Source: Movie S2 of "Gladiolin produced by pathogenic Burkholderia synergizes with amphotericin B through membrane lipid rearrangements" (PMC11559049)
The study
The authors test gladiolin, made by Burkholderia gladioli, alone and together with antifungal drugs on Candida and Cryptococcus, and use artificial membranes to study how the compounds act on lipids.

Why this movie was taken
It is the gladiolin-alone condition (20 µg/mL) in a set of atomic force microscopy time courses that also includes a control, amphotericin B, natamycin and combinations. No cells are filmed. The sample is a supported lipid bilayer of POPC:ergosterol (80:20) on a mica disk, in buffer. Single panel; colour shows surface height, darker being lower and yellow higher. The paper says black spots are areas where no bilayer has formed. Tracking lasted 120 min; no clock is printed and the interval between images is not stated. The stated imaging size is 5 × 5 µm (256 lines); scale bar 2 µm.

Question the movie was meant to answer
Does the topography of the bilayer change over time in the presence of gladiolin alone, and if so, how, where and when?

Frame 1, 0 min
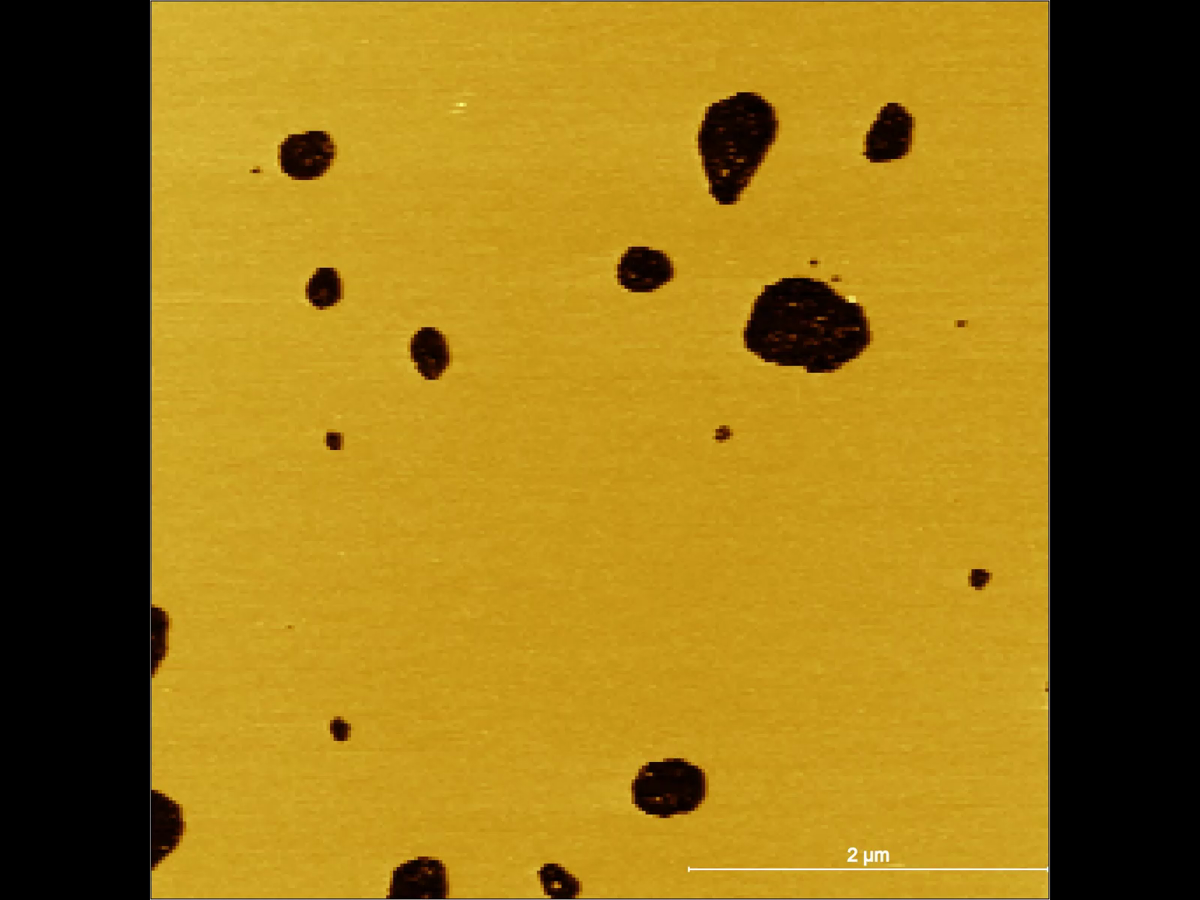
The system is a minimal model of a fungal membrane: two leaflets of POPC stiffened by ergosterol, the main fungal sterol, resting on mica with a thin water film beneath. POPC's kinked, unsaturated chains keep such bilayers fluid at room temperature, while ergosterol slots between them, ordering the chains and tightening the packing. With no proteins, cell wall or metabolism, any change must come from lipids, the added compound, or their contact with the support. The experiment asks whether gladiolin alone can reorganise this sheet by inserting, thinning it, extracting lipid or opening holes. Polyenes such as amphotericin B are known from other work to bind ergosterol and remove it from bilayers.

At this first time point the membrane is nearly continuous and uniformly flat, with no raised or sunken domains, so the lipids appear well mixed at this resolution. It is interrupted by gaps where bilayer never formed, from under 0.1 µm to about 0.7 µm across. Most have smooth, rounded rims, as expected when line tension shortens a costly exposed edge; the pear-shaped one may be two merged gaps. These free edges are where lipid could most easily be gained or lost. Whether gladiolin has already acted cannot be judged from one frame.

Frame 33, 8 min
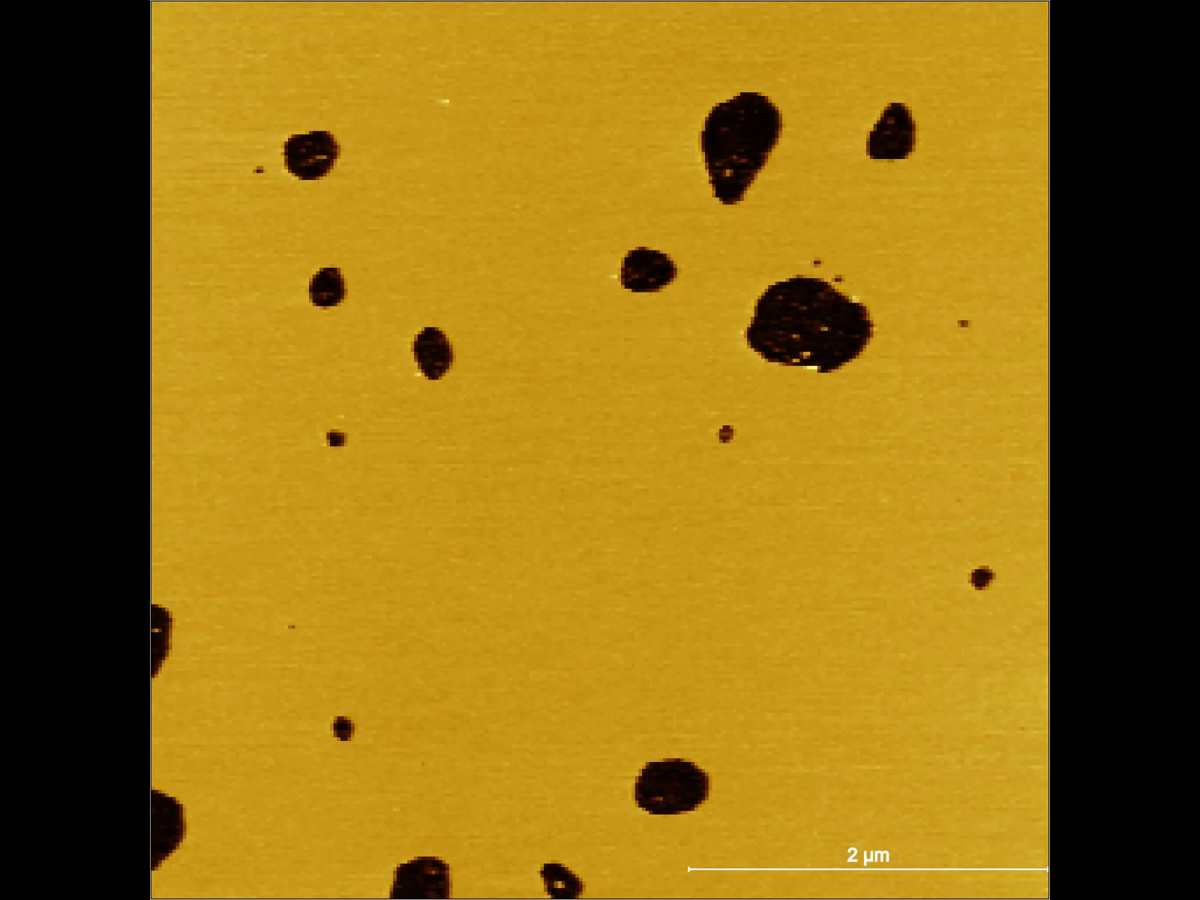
The membrane holds its structure through these first minutes: no new hole opens, no existing gap clearly widens or seals, and the intact sheet stays level, with no thinned or raised domains. Total gap area is constant to within about 1%, and the gaps keep their outlines and spacing, apart from a small common shift that is stage drift.

Nothing in these scans shows that gladiolin is in the buffer yet, so this steadiness is best read as the behaviour of the POPC:ergosterol sheet itself. It sets a useful reference: later insertion of molecules should expand the sheet and push lipid into the gaps, while plain loss of lipid should enlarge them. Changes in packing or thickness could complicate either sign.

The pear-shaped gap has not rounded and the tiniest holes remain open, so line tension is not visibly reshaping these rims; adhesion to the mica probably pins them, although lipids may still diffuse within the sheet. A few raised specks at the largest gap's rim vary between scans. They could be loosely attached lipid or tip-edge spikes, and are not evidence of remodelling.

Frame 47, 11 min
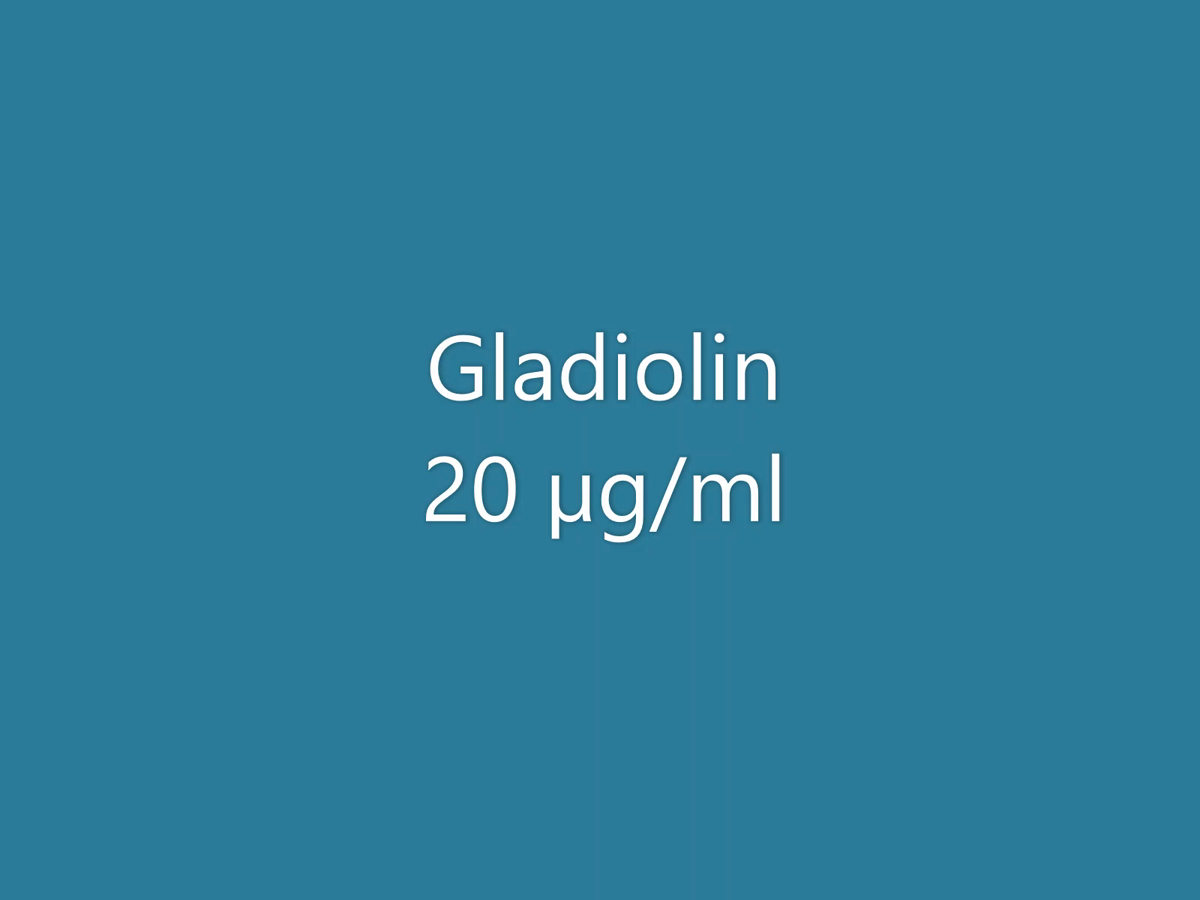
The membrane is not imaged at this point: a caption reading "Gladiolin 20 µg/ml" replaces the height map, so nothing can be said about the bilayer over this interval. The card very probably marks the addition of the compound, because the other movies opened from this series place the same kind of card after a few scans, and the control's names only 0.5% DMSO and buffer.

The scans before it are therefore the untreated baseline. On its own, the POPC:ergosterol sheet stayed level and kept its gaps open with unchanged rims, so later thinning, new holes, or widening or closing of gaps can be compared with this same membrane. A stable baseline is not guaranteed in this preparation: in the solvent control, a different patch, gaps had already lost about 6% of their area before its card. Gladiolin must first reach the bilayer through the buffer and partition into it, so an effect could lag behind addition. Because the card occupies movie time, the minute labels may not match true exposure time.

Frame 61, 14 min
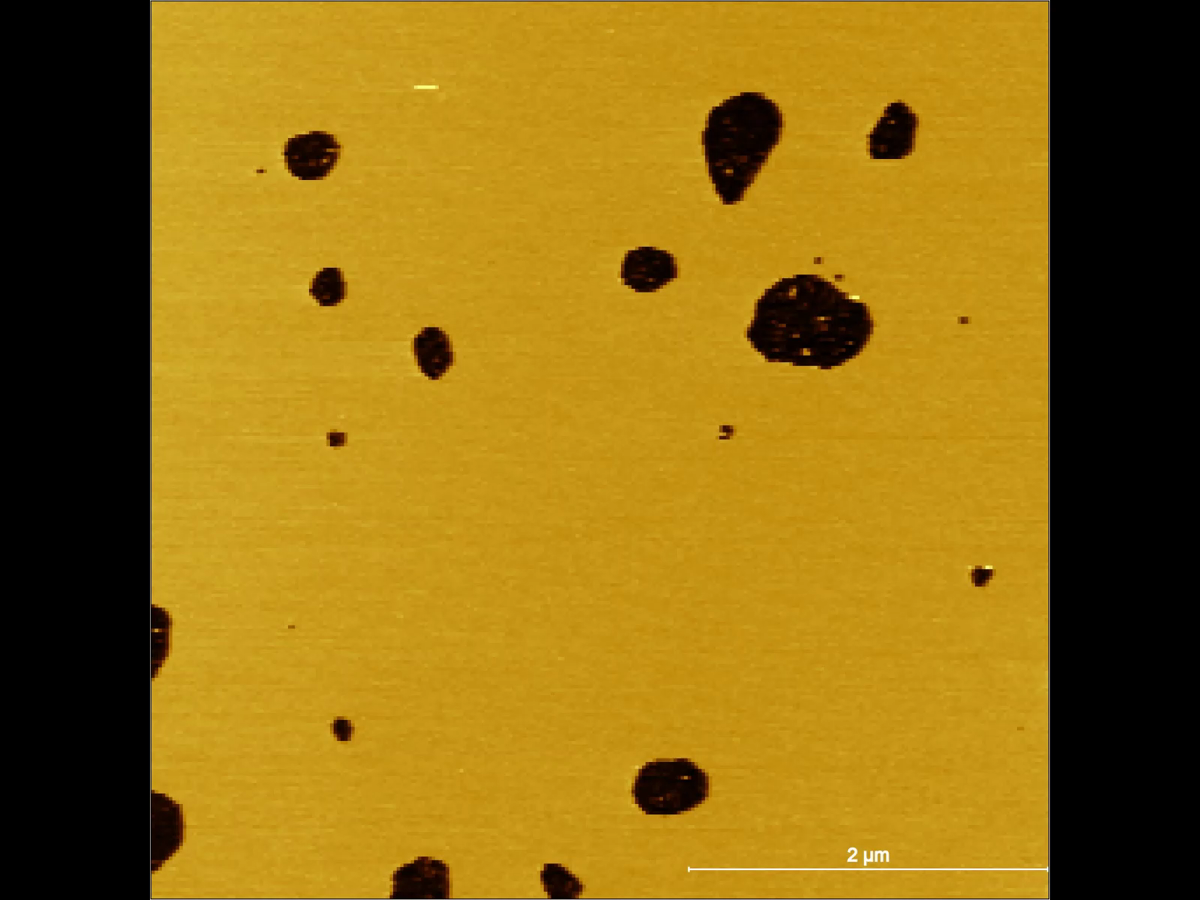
The membrane comes through the presumed addition of gladiolin with no structural change large enough to recognise. The same patch is back in view, its sheet level and continuous between the gaps. The largest gap is still about 0.7 µm across, the pear-shaped one keeps its tapered end, and pinholes under 0.1 µm remain open. Those pinholes are informative, because even slight lateral expansion of the sheet could seal them, and loss of lipid from their rims should widen them.

So gladiolin, if present, has not yet caused detectable net insertion, extraction or thinning. It may still be reaching the bilayer, or sitting among the lipids at too low a density to alter height or area; this early scan cannot separate these from no binding. Small raised specks lie on the exposed mica inside the larger gaps. They could be adsorbed lipid or compound, or scan noise, so I would not read them as gladiolin binding.

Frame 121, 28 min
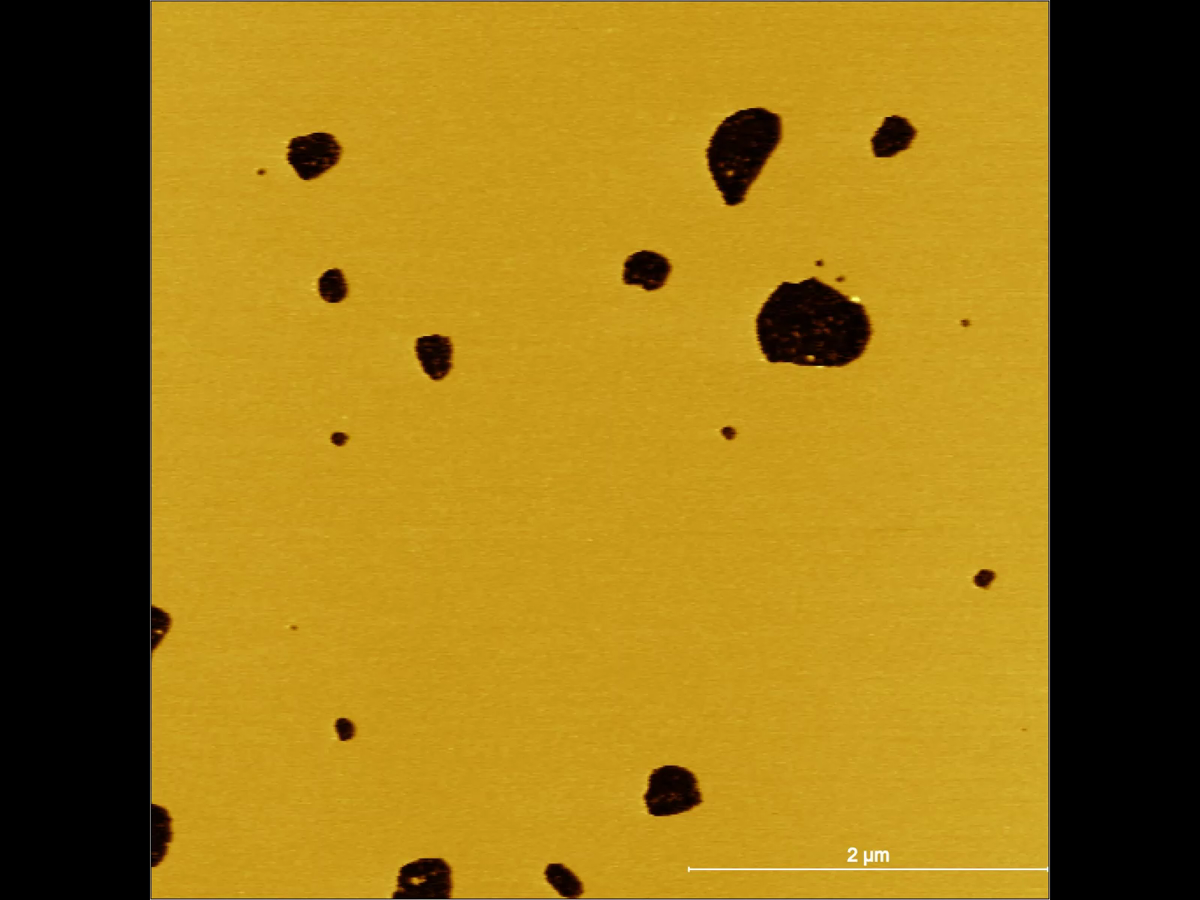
The membrane is now spreading into its gaps: bilayer edges have advanced over bare mica, while the sheet stays level and no new holes open. The rims held for one more scan, then total gap area fell by about a fifth, nearly all of it in two scans. The pear-shaped gap's blunt end jumps back by roughly 80 nm between consecutive scans while its tapered tip barely moves, the rounded gap low in the field loses about 30% of its area, the small gap near the upper right over a third, and the largest about 10%. Pixel sampling became finer as the biggest step appeared, but the retreat began in the last coarse scan and spares some rims while moving others, so it is not a sampling effect.

Gladiolin could be inserting among the lipids and enlarging the sheet, but spreading does not by itself report insertion. In the study's solvent-only control, a different patch, gaps also shrink, by 8% over the same number of scans, so lipid arriving from outside, relaxation of the rims under line tension, or solvent exchange may contribute. Nor does closure rule out extraction: in the amphotericin B movie, gaps narrow while thinner domains spread. Uneven advance leaves some rims angular, suggesting local pinning on mica. The pinholes persist.

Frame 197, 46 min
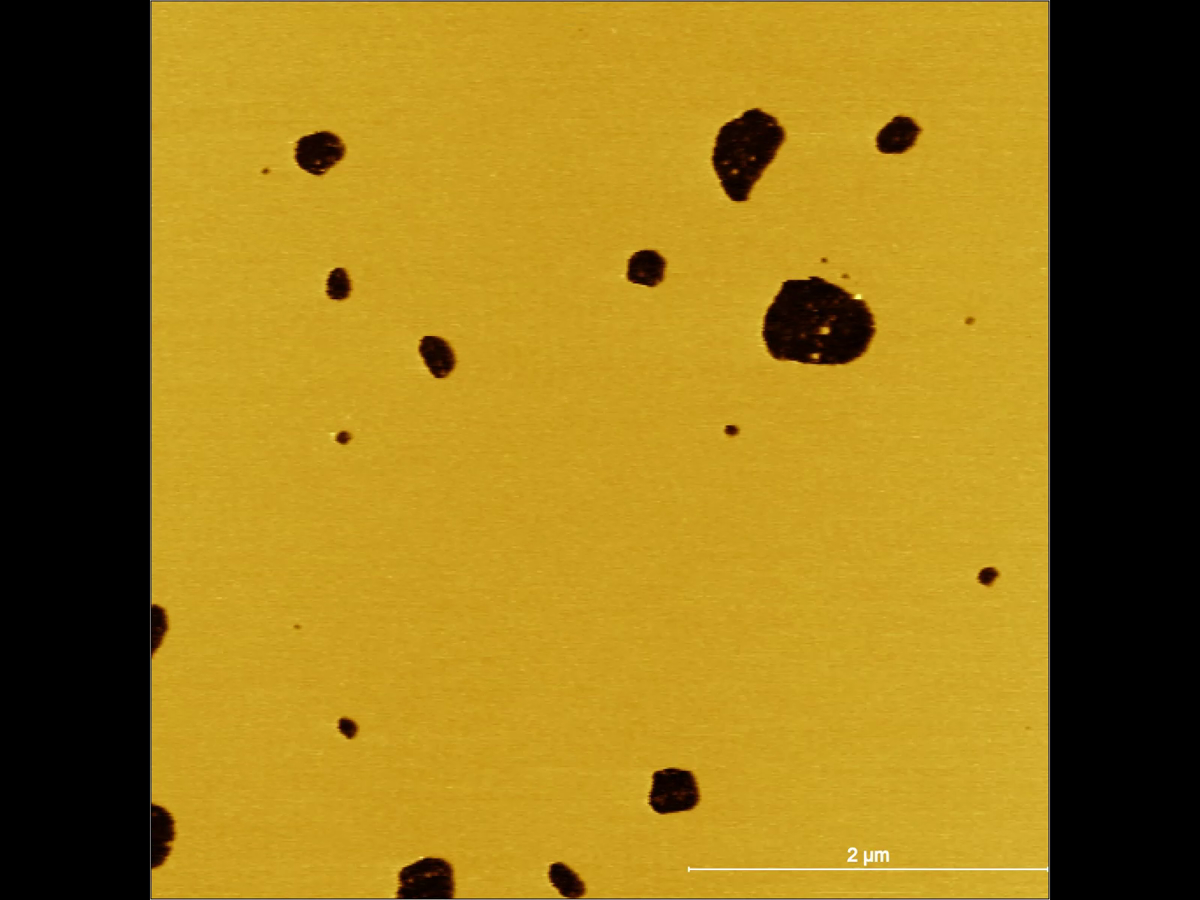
The membrane keeps creeping into its gaps, but much more slowly than before: total gap area falls by only about 8% here, against a fifth in the previous interval. It stays level with no new holes. The rounded gap low in the field has lost about a fifth of its area, the largest only a few per cent. The gap beside it loses its pointed side abruptly, by roughly 40 nm near the end of the interval, and a wedge-shaped gap relaxes into an oval. Rims therefore advance by local slips, as if lipid at the edge is held on the mica and then released. A blunting tip would narrow every gap evenly, so it cannot explain this alone.

The sheet is still gaining covered area. Gladiolin insertion remains a candidate, with line tension probably helping to round the rims; in the solvent control, a different patch, spreading slows here too, to about 3% over the same scans. Several pinholes look smaller or shallower, which may mean slow filling or poor tip access. One raised speck on the largest gap's floor holds its place over the last scans, so it is probably adsorbed lipid or compound, not scan noise.

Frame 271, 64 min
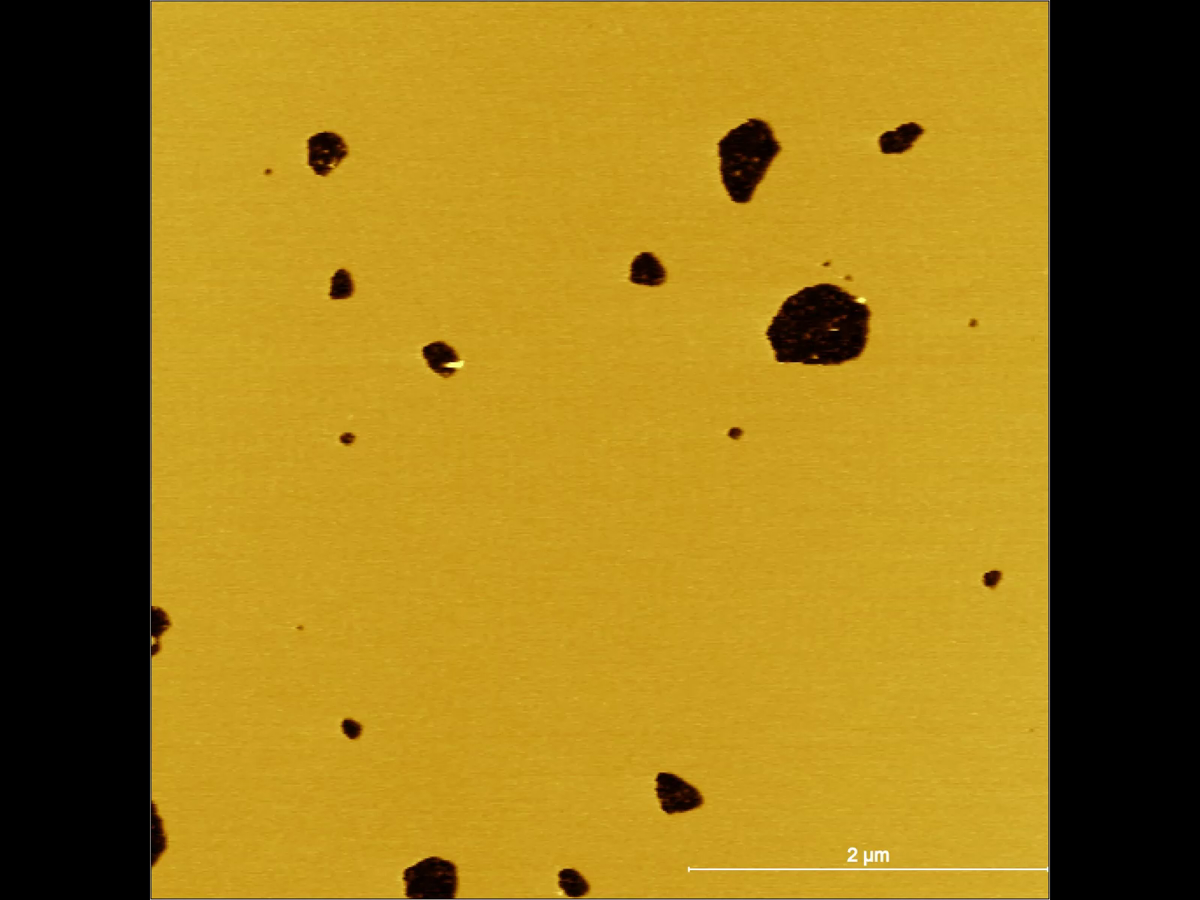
The membrane gains ground on the mica faster again: total gap area falls by about 17%, twice the loss of the previous interval, and the largest gap now takes a full part, losing roughly 15% after only a few per cent, while the sheet stays level and opens no holes. Advance is again uneven: the squarish gap low in the field loses a corner abruptly early in the interval and becomes a wedge, and the one near the upper right narrows to a waist. A gap cut by the field's left edge becomes notched, and a thin strip of membrane seems to split off a small remnant.

These angular outlines suggest that pinning, not line tension alone, sets where edges move. In the solvent-only control, a different patch, gaps become slightly rounder while total gap area stays nearly constant over the same scans, so the continued net gain seen here is more than that relaxation supplies. Gladiolin insertion could be its source, but the movie does not report it.

Most pinholes persist, perhaps held by strong pinning. A tall, streaky deposit appears midway at the oval gap's rim, probably loosely attached lipid or compound. The persistent speck in the largest gap has nearly vanished, so it too was weakly held.

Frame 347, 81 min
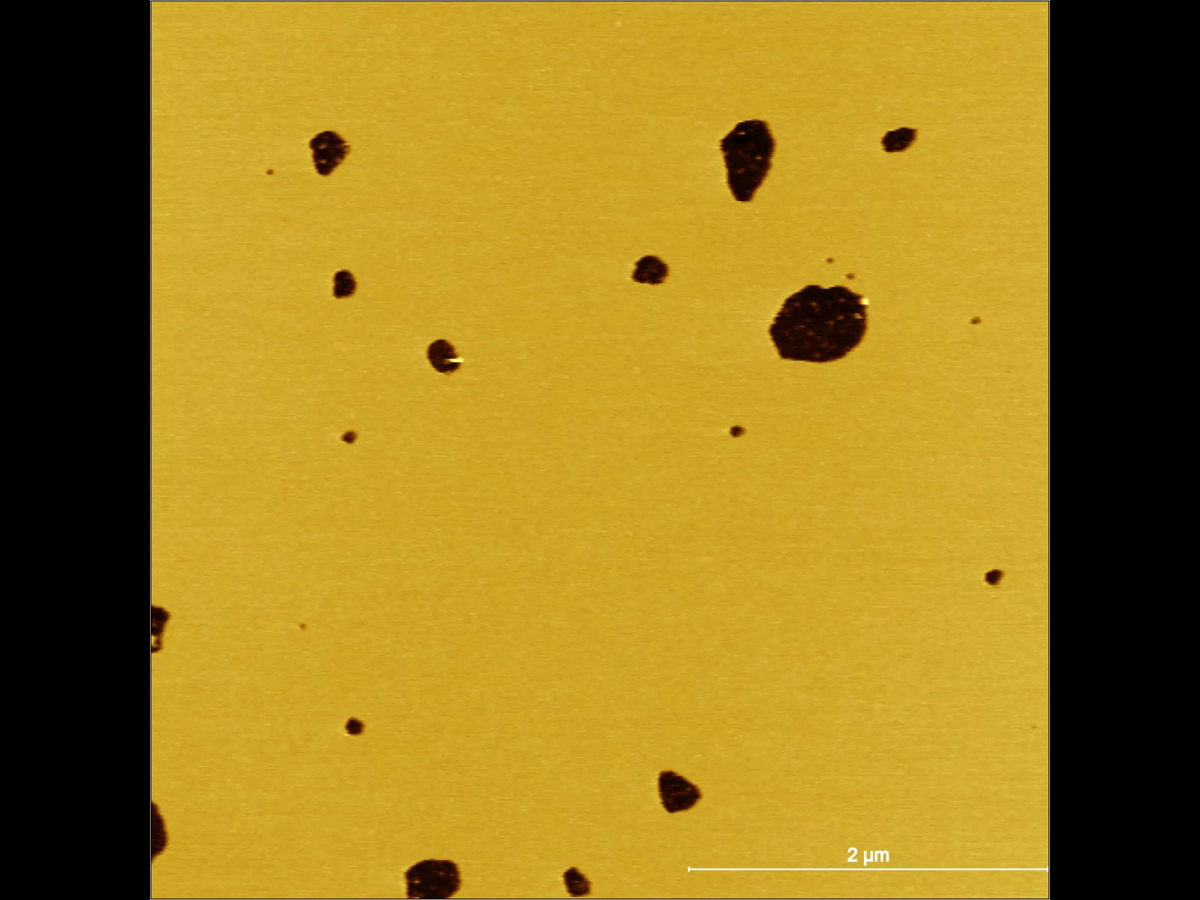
The membrane is still advancing over bare mica, but by smaller steps, about 10% of the total gap area, and much of the gain is now at corners and protruding ends of the gaps. The pear-shaped gap loses its side corner early. The waisted gap near the upper right drops its narrow tip by about 40 nm in one abrupt slip later on, and the largest gap loses about a tenth of its area as its angular base rounds off. The wedge low in the field barely changes.

Line tension probably helps pull in these costly corners, with pinning deciding where rims hold. Rounding a corner cannot by itself supply the extra covered area, which may come from gladiolin insertion or from lipid outside the field. The slowing could mean that this supply is nearing its limit or that the remaining rims are strongly pinned.

The sheet stays level and pinholes persist. One scan's burst of streaks leaves no mark, so it was tip disturbance or passing material, not damage. The oval gap's deposit almost disappears and returns, confirming loose attachment. The left-edge strip no longer clearly separates two gaps, so it was not a stable bridge.

